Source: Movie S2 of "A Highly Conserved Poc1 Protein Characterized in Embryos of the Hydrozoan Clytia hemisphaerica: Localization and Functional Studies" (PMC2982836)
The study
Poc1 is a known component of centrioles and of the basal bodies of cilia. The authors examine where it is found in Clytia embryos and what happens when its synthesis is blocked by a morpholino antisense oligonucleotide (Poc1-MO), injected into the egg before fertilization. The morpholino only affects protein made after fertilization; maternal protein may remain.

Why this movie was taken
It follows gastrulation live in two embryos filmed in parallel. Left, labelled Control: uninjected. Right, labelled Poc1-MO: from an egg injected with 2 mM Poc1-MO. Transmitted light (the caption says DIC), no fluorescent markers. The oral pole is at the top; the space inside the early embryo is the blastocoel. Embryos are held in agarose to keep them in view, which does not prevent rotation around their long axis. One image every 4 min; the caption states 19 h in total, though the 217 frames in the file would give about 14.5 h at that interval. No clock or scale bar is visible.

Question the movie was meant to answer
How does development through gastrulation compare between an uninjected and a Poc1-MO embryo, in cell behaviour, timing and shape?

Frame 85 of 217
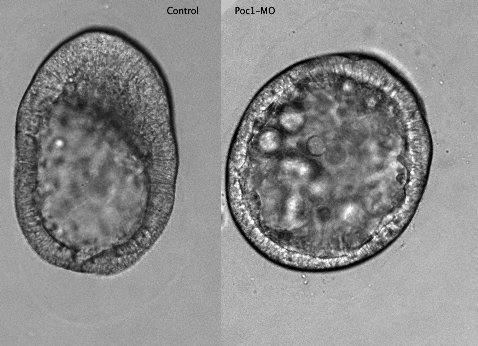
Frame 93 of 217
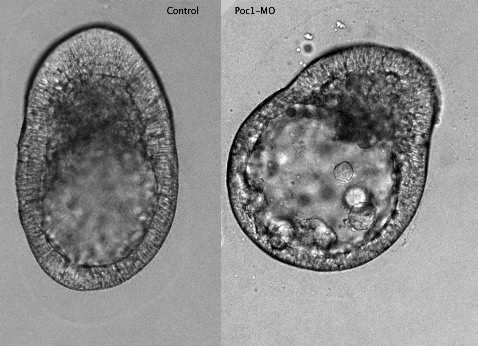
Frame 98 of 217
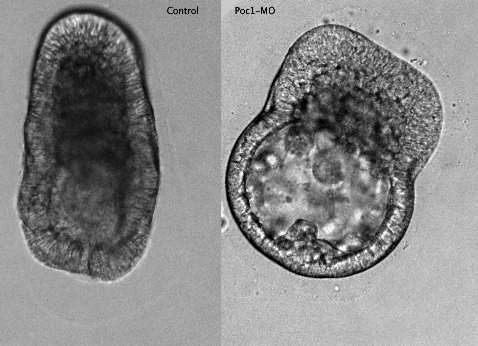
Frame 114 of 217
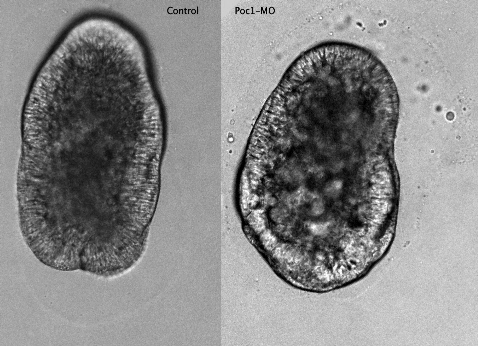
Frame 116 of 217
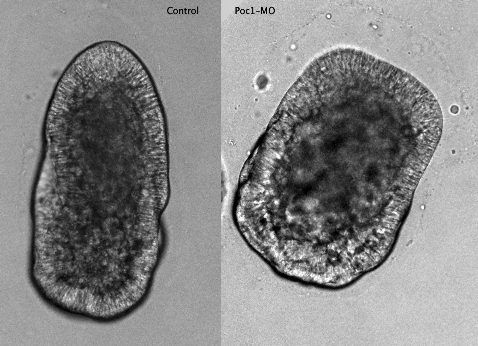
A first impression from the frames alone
Body narrowing seems to travel aborally with the endoderm front. Seen: in the control (98-99) the body is narrow where the dark endoderm mass lies, and stays wider, with a shoulder, around the remaining cavity. In Poc1-MO (93-105) a shoulder or waist separates the endoderm-filled oral part from a still round aboral cavity. By 112 the front has moved aborally, and the side indentation lies lower too. Established: Clytia elongation has been attributed to planar-polarity-dependent intercalation in both layers (PMC12221298). Inference: ectoderm may narrow locally once endoderm contacts it, or endoderm may pull the wall inward, rather than the whole wall converging at once. The exaggerated Poc1-MO cavity would make this local coupling easier to see. A passive alternative is that the part still inflated by fluid simply stays round.

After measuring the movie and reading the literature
Embryo's main waist does not follow inner cells
In one normal and one Poc1-depleted jellyfish embryo the body does become waisted as inner cells fill its cavity, but the normal embryo narrows along its length at about the same time, and the treated embryo's main waist stays put while the inner cells move past it.

During gastrulation in Clytia, cells leave the oral wall and fill the blastocoel towards the aboral end while the embryo becomes a longer, thinner planula. The first reader suggested that body narrowing travels with this endoderm front, as if inner cells locally pulled in or triggered the wall. The decisive tests, imaging the cells or blocking ingression, cannot be run on this movie, which has one embryo per condition. Two shape predictions can be tested: the waist should move with the front, and each level should narrow when the front reaches it.

The shapes are real, and the front advances, from 0.43 to 0.81 of body length in the control (frames 80-104) and from 0.45 to 0.75 in Poc1-MO (frames 93-115).

The main waist does not travel in Poc1-MO. Of 35 deep indentations in 23 of 24 frames, 26 lie at 0.35-0.50, and from frame 105 onward 0 of 17 lie within 0.08 of the front. The measure tracks a synthetic moving waist. The thick oral bulge and shoulder already exist at frames 60-81, before the dark mass advances. The control has too few deep indentations to judge, but its width falls nearly together: 14 of 14 levels have midpoints at frames 93-97.5, whereas the front takes about 21 frames to go from 0.45 to 0.80. A simulated front-linked wave was recovered at the 10 levels from 0.40. A second timing measure scatters more, with the oral end latest.

Some evidence points the other way. Poc1-MO loses width orally before aborally, although faster than the front moves. Its shallow, most aboral notches shift aborally as the front advances (46 sides, rho 0.49), which is probably the lower notch the reader saw. Yet notches coincide with the front no more often than when frames are shuffled (13 of 48 sides against 16.4). Extra ectodermal folds, gradual shrinkage of the large cavity, or hidden endoderm creeping ahead could all produce this; the movie cannot choose.

The source paper already suggests that migrating endoderm deforms the ectoderm by traction, and Figure 5C shows a waisted Poc1-MO embryo. A later paper ties elongation to gastrulation, planar polarity and endoderm. Key Clytia papers from 2001 and 2020 could not be read, and Movie S1 ends before gastrulation. The waist is real; its locking to the front is not shown in either embryo, and any local coupling in Poc1-MO remains untested.

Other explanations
(1) Endoderm traction or contact narrowing the ectoderm locally (about 20%). For: Poc1-MO width loss ordered oral to aboral; most aboral notch shifts aborally; the authors suggest traction and show actin knots. Against: main waist stays (0 of 17 near the front from f105); notch-front coincidence no better than shuffled (13 of 48 against 16.4); control levels narrow together. Endoderm cells creeping along the wall ahead of the dark front would be missed, so this is not excluded. 
(2) Whole-body PCP-dependent intercalation of both layers: compatible with the best explanation and not separable from it here. For: near-synchronous control narrowing with lengthening (261 to about 270, f93-112); literature. Against: apparent volume also falls; the later length step to 284-289 coincides with the focus/illumination jump at f115-116. 
(3) Rotation or oblique view making the apparent waist movement (about 10% as full explanation; a certain contributor). For: width and shoulder alternate between neighbouring frames. Against: the Poc1-MO indentation recurs in 23 of 24 frames. 
(4) Ectodermal folds appearing independently (about 10% as sole cause of the shallow, later notches and the control shoulder). For: often one-sided, seen in the control after the cavity is filled, several per side late in Poc1-MO. Against: the control shoulder at f98-99 is seen on both sides.

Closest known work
Nearest opened: PMC2982836 (source; passages and figures): same movie; suggests endoderm traction deforms the ectoderm; pictures the Poc1-MO waist; does not measure width against front. Left over here: the measurement that the main waist stays while the front passes and, in one Poc1-MO embryo, graded width loss. PMC12221298 (opened by passages): elongation occurs mainly with gastrulation and endoderm migration and requires both PCP and endoderm; marks the endoderm front in images; no local travelling narrowing in the passages read. Cited there and not available in my searches, so not read: van der Sande et al. 2020, Kraus et al. 2020, Byrum 2001; these may hold the relevant shape data. PMC4636290 (abstract only) and PMC11081494 (abstract only): mechanical coupling between an internalising layer and axis extension in Drosophila; analogies with different geometry.

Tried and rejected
First segmentation was loose and caught debris; tightened and redrawn. Width-profile kink was too noisy. Rolling-median half-times and sigmoid fits agree that control narrowing does not move aborally with the front, but the half-times scatter more. Bootstrap used only 25 frame resamples, which ignore serial correlation; p values for notches also treat frames as independent. Front remeasured in left, centre and right strips: it advances with scatter and no strip gives a consistent early front. Poc1-MO timing before about f89 was discarded because the view is end-on or oblique. After the check, I tested all shallow notches, the most aboral notch, and notch-front coincidence against shuffled frames.

